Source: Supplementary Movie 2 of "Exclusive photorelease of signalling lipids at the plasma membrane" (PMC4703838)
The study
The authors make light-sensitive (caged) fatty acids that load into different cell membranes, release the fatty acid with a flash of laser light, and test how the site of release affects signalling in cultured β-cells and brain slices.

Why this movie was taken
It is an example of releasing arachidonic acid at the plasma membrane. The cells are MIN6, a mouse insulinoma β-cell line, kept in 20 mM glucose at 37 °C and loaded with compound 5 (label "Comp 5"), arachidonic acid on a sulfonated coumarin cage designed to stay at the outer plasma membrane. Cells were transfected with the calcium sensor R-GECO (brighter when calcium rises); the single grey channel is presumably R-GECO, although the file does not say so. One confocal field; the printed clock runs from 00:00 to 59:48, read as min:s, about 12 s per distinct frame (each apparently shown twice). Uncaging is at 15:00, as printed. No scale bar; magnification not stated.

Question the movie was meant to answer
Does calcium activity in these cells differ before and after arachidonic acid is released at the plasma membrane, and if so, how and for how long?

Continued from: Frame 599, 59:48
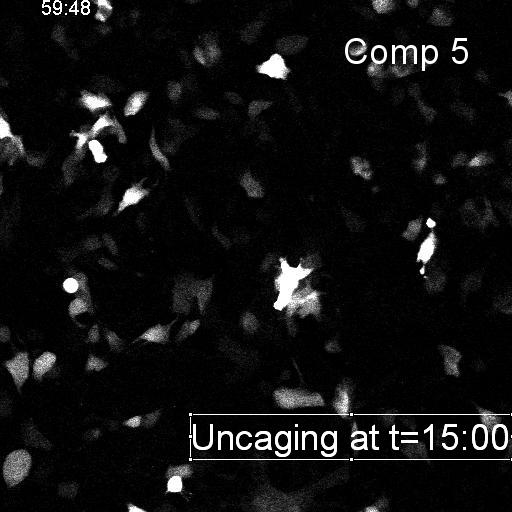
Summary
MIN6 β-cells turn glucose metabolism into calcium signals: ATP closes K-ATP channels, the cell depolarises, and calcium enters until it repolarises and pumps clear it. In 20 mM glucose these cells were already oscillating before release: sparsely to 09:00, then in overlapping rounds near 10:00 and 11:48. By 15:00 most were between bouts. The flash, meant to free arachidonic acid at the plasma membrane, was followed by a widespread, staggered rise at 15:06 to 15:12, from 13 to 58 of 86 readable cells. GPR40 with IP3-dependent ER release is the likely route (an inhibitor implicated GPR40 in the source laboratory, PMC10077588); the movie cannot exclude direct channel modulation. About 33 cells were still raised at 16:00, and the pre-flash level returned by 16:36. Sparse bouts to about 24:00 gave way to more activity, with group rounds near 34:48, 41:24 and, broadest, 52:42, without another flash. Each round broke up cell by cell, and the field was quieter by the end. Glucose with patchy coupling probably drives this.

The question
Calcium activity changes sharply at release: about 50 cells start rising within half a minute, against 16 at most in any later or settled baseline half-minute. This shared response lasts about one and a half minutes. There is no lasting suppression: about 12% of cells are high at a time from 18:00 to 24:00, 19% from 24:00 to 33:00 and 22 to 25% afterwards, compared with 8% from 03:00 to 09:00 and 23% from 09:00 to 15:00. The later activity exceeds the early baseline but only matches the minutes before the flash, so a lasting increase is possible but not shown by this field alone. The source laboratory does report more frequent and more pronounced transients (PMC10077588).

Light alone explains the rise poorly: photoactivation of purified R-GECO1 decays within about a second (PMC3586699). In the companion movie of release at internal membranes, 30% of quiet cells rose after the flash, against 70% here, and activity then fell below its baseline. That comparison supports an effect of release site, but it is one field each, without a light-only control.

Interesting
First, the pointed cell, two spindle cells and the angular cell above the centre responded to the flash and tended to fire together later, around 42:00 and 53:00, more than chance overlap would give for the two spindle cells. Their order is not fixed: the short spindle cell led before the flash, and the pointed cell fired without the spindle cells at 50:48. They may share gap junctions or a secreted signal such as ATP. Confidence is low to moderate; block gap junctions or purinergic receptors.

Second, neighbours can run on different clocks. Of two adjoining cells above the lower-left column, one fires brief spikes, mostly one or two 6-second frames long, throughout; the other is nearly silent between 03:00 and the flash and more active late. Despite glimpses that suggest alternation, they show no consistent turn-taking. Different channel make-up or weak coupling could explain this. The difference is clear, the cause is not; test with faster imaging and paired recording.

Third, some cells change shape or are lost late. A small cell in the column becomes lobed near 44:48, rounds up by 47:30 and stays saturated; a round cell beside it loses its signal between 55:48 and 56:24; a triangular cell near the bottom retracts from 57:48, leaving fine threads. Calcium overload, phototoxicity, detachment or, for the rounding, mitosis could explain these. The events are clear, the causes uncertain; add death and DNA markers and compare unflashed cells.

